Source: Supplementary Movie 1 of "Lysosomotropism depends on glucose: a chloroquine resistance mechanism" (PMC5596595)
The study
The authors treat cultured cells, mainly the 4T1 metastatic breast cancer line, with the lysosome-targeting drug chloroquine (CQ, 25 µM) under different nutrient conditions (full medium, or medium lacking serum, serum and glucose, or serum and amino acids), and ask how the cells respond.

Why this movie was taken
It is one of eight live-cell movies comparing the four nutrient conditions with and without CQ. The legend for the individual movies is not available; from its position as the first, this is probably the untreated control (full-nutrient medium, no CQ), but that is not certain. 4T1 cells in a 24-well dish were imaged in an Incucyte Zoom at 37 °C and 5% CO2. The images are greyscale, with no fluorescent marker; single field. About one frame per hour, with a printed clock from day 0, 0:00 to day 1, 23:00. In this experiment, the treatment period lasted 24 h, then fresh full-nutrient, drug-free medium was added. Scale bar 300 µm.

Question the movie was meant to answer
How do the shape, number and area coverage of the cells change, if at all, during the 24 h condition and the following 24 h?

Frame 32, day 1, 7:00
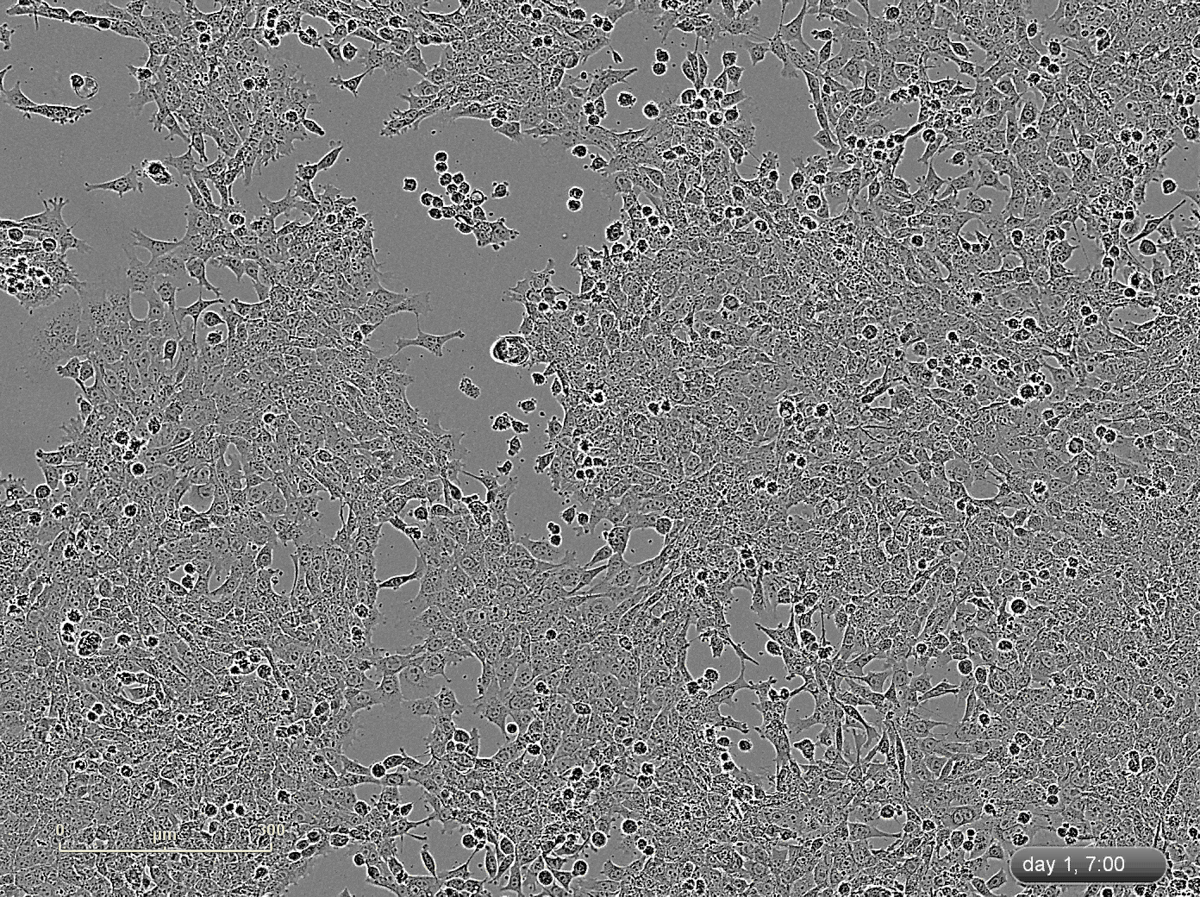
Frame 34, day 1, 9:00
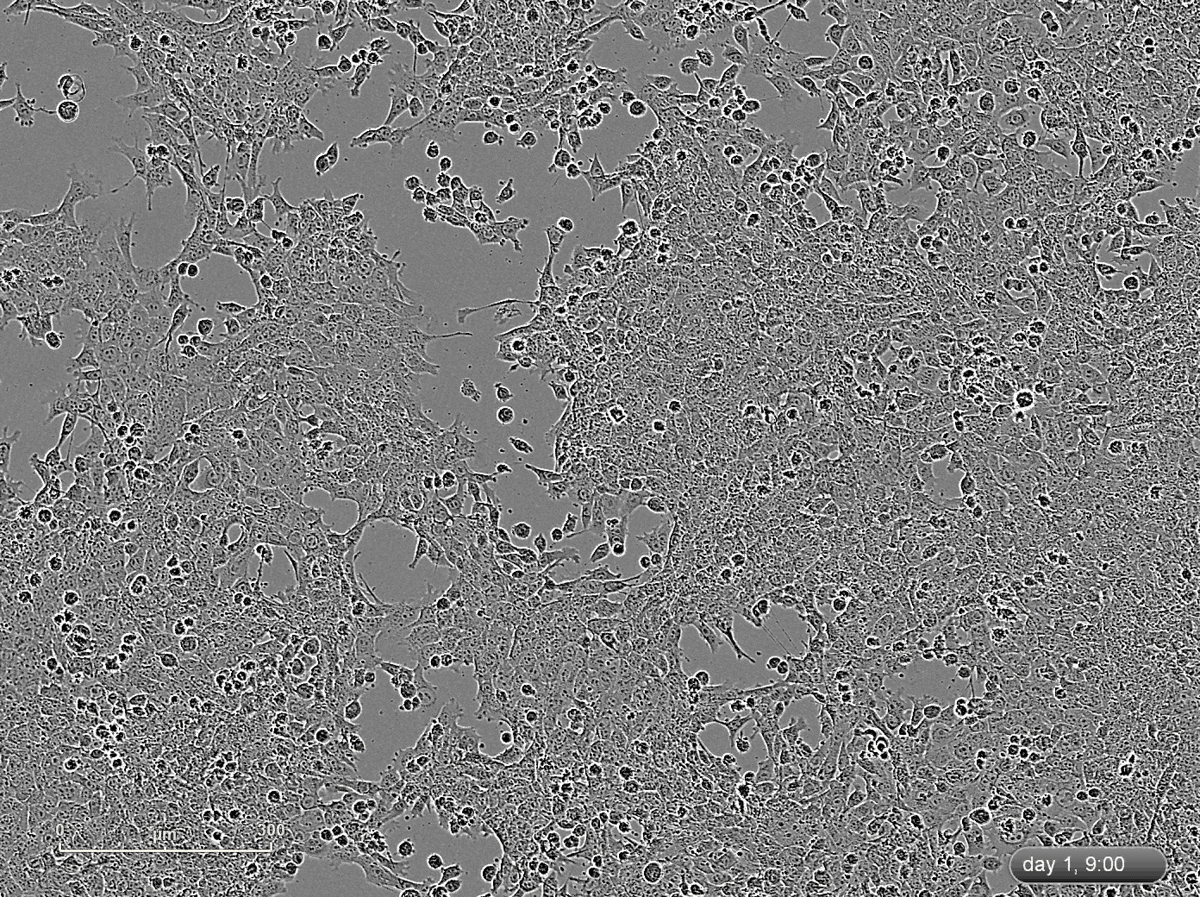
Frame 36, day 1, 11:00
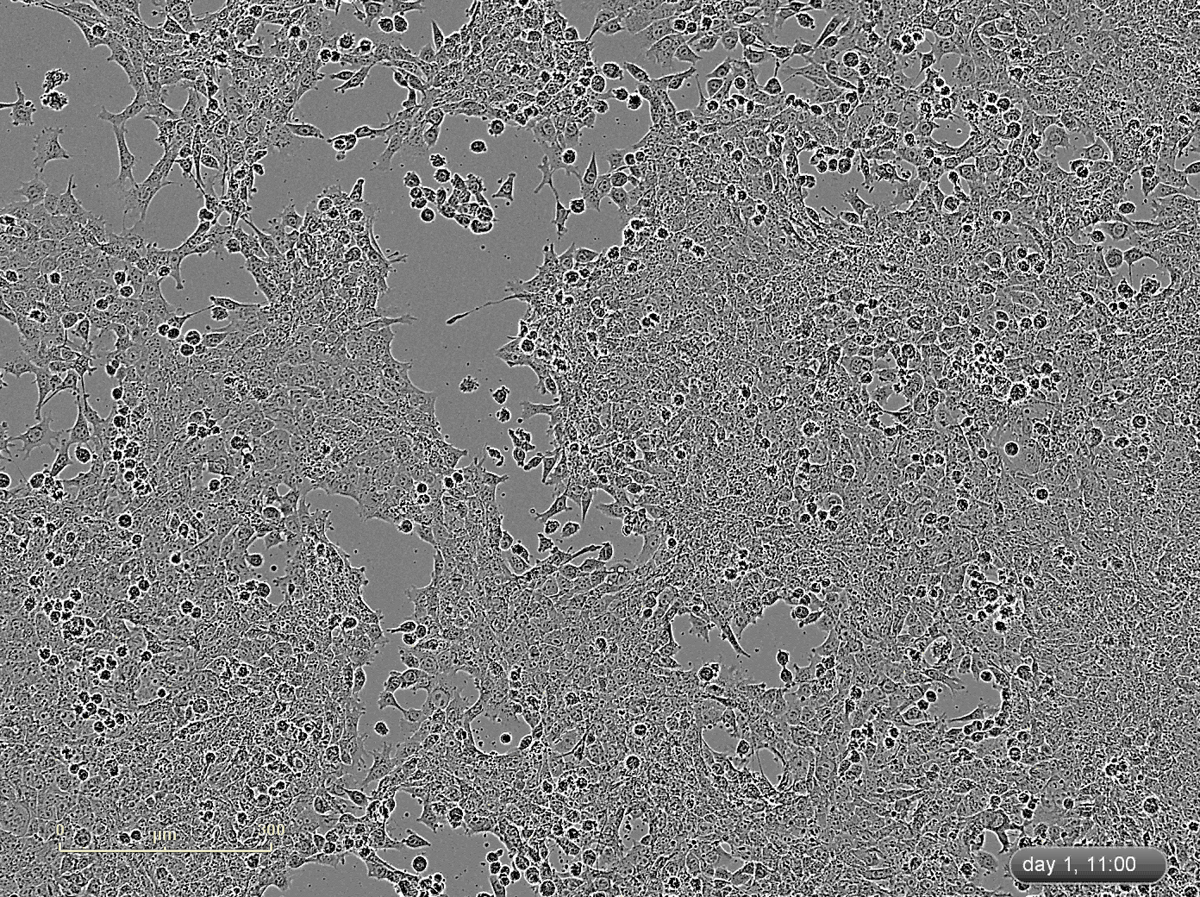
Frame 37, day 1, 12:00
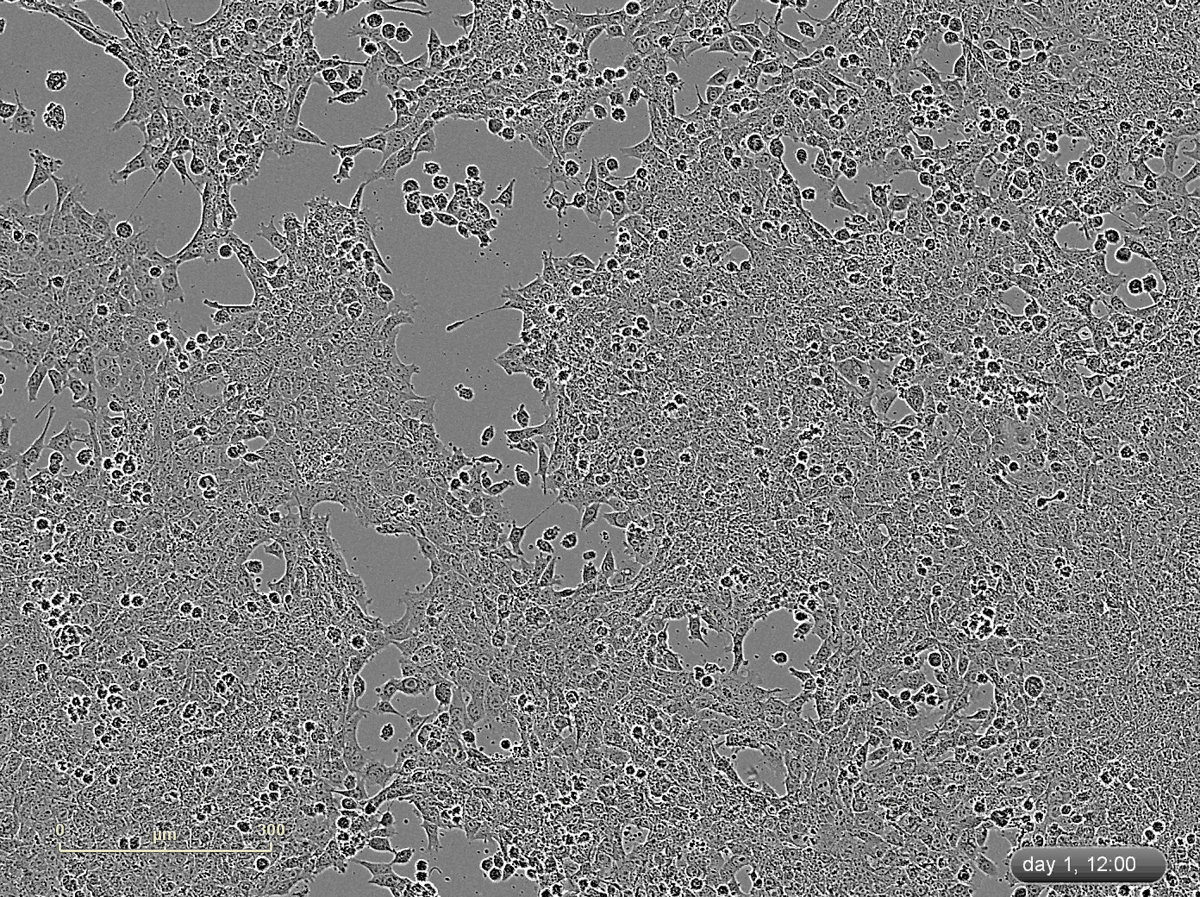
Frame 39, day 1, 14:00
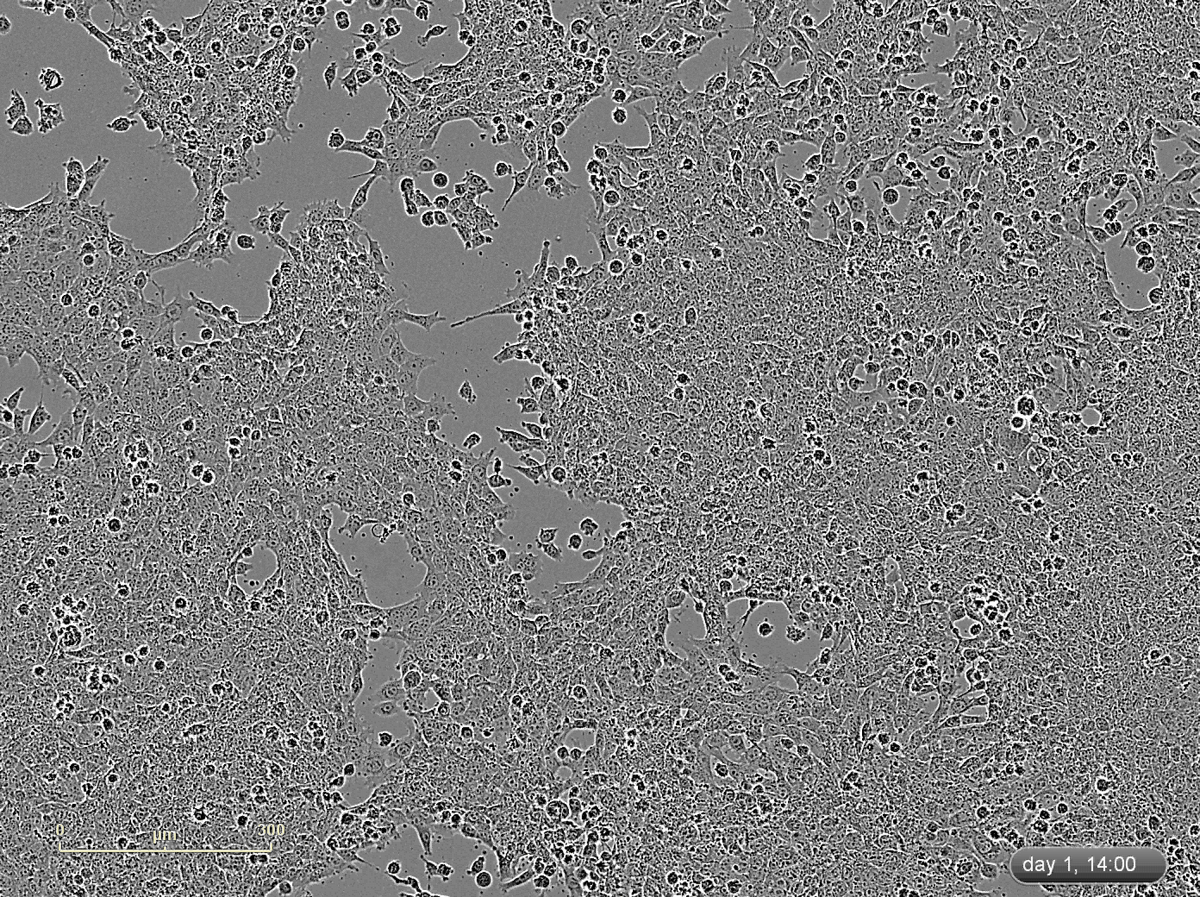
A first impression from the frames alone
An unusually large, round, granular cell stays whole for at least eight hours among small satellites, then is lost. Seen: from day 1, 14:00 to 22:00 a dark, granular, bright-haloed body, clearly larger than neighbouring round cells, holds nearly the same place relative to the sheet after field jumps. Smaller round bodies crowd beside it, and at 23:00 an irregular clump lies there. A bright-haloed round body is already at about this place from roughly 6:00, so the cell may be older than the notes recognised, though its identity across those hours is not secure. Known: normal mitotic rounding lasts far less than eight hours, and apoptotic cells usually fragment within a few hours. Inference: this could be a polyploid cell arrested in mitosis that ends in mitotic catastrophe, a cell that has engulfed neighbours (entosis), a tight multicellular ball, or a loosely attached giant cell. Both entosis and polyploidy would bear on nutrient scavenging and lysosome use, which the study addresses.

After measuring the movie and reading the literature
Large round body persists, then is lost
In untreated mouse breast cancer cells, one round body about twice the usual width stayed at one place in the cell sheet for at least eight hours and was then replaced by small scattered bodies; similar large bodies occur elsewhere in these movies, some looking like tight clumps and some like single cells.

What cannot be tested comes first: with no nuclear or membrane marker, hourly frames and 1.4 um pixels, neither the number of cells in this body nor the cause of its loss can be settled.

The sighting itself holds. In the untreated 4T1 control one granular, bright-haloed body, 24-29 um across, is found in 10 of 10 frames from day 1, 13:00 to 22:00. Nine of 951 round detections in those frames reach a radius of 8 px, and all nine are this body. It stays within a span of about 31 um in sheet coordinates through several stage jumps. At 23:00 it is gone, with small bodies at the site; focus and registration are normal. The loss rests on a single frame, because the last file frame is a copy.

Before 14:00 the picture is less simple. The site shows a clump at 12:00 and two lobes with three satellites at 13:00. Part of the reader's refuting condition, several round bodies together, is thus met just before the smooth stage. The suggestion that the body dates from 6:00 is not secured.

To see how such bodies behave, I followed every large round body with at least seven detections in the four full-field movies opened: 17 tracks. By eye, seven are joined units or open out into several cells, six look like one cell, and four are undecided. Two that look single still become lobed or rosette-like for a time. This cut my support for the cluster reading. Unbroken runs of eight hours or more occur in Movies 5 and 7 and twice in this control, but not in Movie 3. No other track was inside a confluent sheet and then lost in this way.

My leading reading is therefore a compact cluster of a few cells (0.4), closely followed by one giant cell (0.33); cell-in-cell is 0.15. A 1.6-fold rise in nominal volume could fit engulfment or slight flattening, and no entry was seen. The dark-area measurement does not tell break-up from floating away. Mitotic arrest is a possibility without evidence here.

The paper does not report it. Figure 4, which shows this experiment, has stills at 23 h, before the event; its text reports rounding with chloroquine and serum starvation, and none of the four supplementary figures shows this experiment. The nearest opened paper describes cell-in-cell formation in untreated MCF7 and HCT116. What is left as new is one 4T1 instance and its timing, of modest interest. Histone and membrane reporters imaged every 5-10 min in z-stacks would decide.

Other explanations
1) One giant, possibly polyploid, rounded cell that blebs, dies or divides: about 0.33. For: circular outline; a circular 28.6 um body at the same site at frame 28; Movie 5 12-19, where a single spread cell of large size rounds up; 6 of 17 tracks look single. Against: two lobes at frame 38. Ploidy and mitotic arrest are untested (no DNA signal), so mitotic catastrophe specifically is unsupported. 2) Cell-in-cell: about 0.15. For: a curved line at frame 38; nominal volume up about 1.6-fold from 24.3 to 28.6 um. Against: no entry or inner vacuole seen (0 events); the rise is only 1-1.5 px in radius and could be flattening; one satellite would add about 0.4 px (inference), below resolution. 3) Other, including different bodies in turn or a swelling dead cell: about 0.12; turnover within frames 39-47 is unlikely given the steady size and place. The ending is separate: breaking up and floating off intact are not told apart. Dark area in the site was 203, 132, 127 px in frames 46-48, too variable to decide, and it gives no support to break-up.

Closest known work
Nearest opened: PMC5505699 (passages): mitosis-linked cell-in-cell formation in untreated adherent MCF7 and HCT116 by time-lapse; same: untreated adherent cancer cells; differs: entry was seen there, none here. PMC10614354 (passages): large and polyploid cells rise with confluence in an untreated NIH/3T3-derived culture; not tracked live. PMC9957731 (passages): live giant cancer cells with internal daughter cells, ovarian, with markers. PMC9402552 (passages): glucose deprivation promotes entosis in MCF7; medium here is full. PMC8534218 (abstract only): cell-in-cell types look alike. What is left as new is only the single 4T1 instance and its timing; six searches surfaced no 4T1 match, which is a limited search.

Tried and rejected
Rejected as causes of the loss: focus, misregistration, repeated frame (only 49 copies 48). Rejected: chance size outlier (9 of 9). Measurements that failed or went against me: radius fit at frame 36 (12.5 px) and unreliable fits at 30 and 32; dark-area accounting too variable; 6 of 17 tracks look single and two of those become lobed, which lowered the cluster reading from 0.5 to 0.4; Movie 3 has no unbroken run of 8, which narrowed the repeat claim. A check, a first attempt at the tally, gave no output and was rerun as checks.

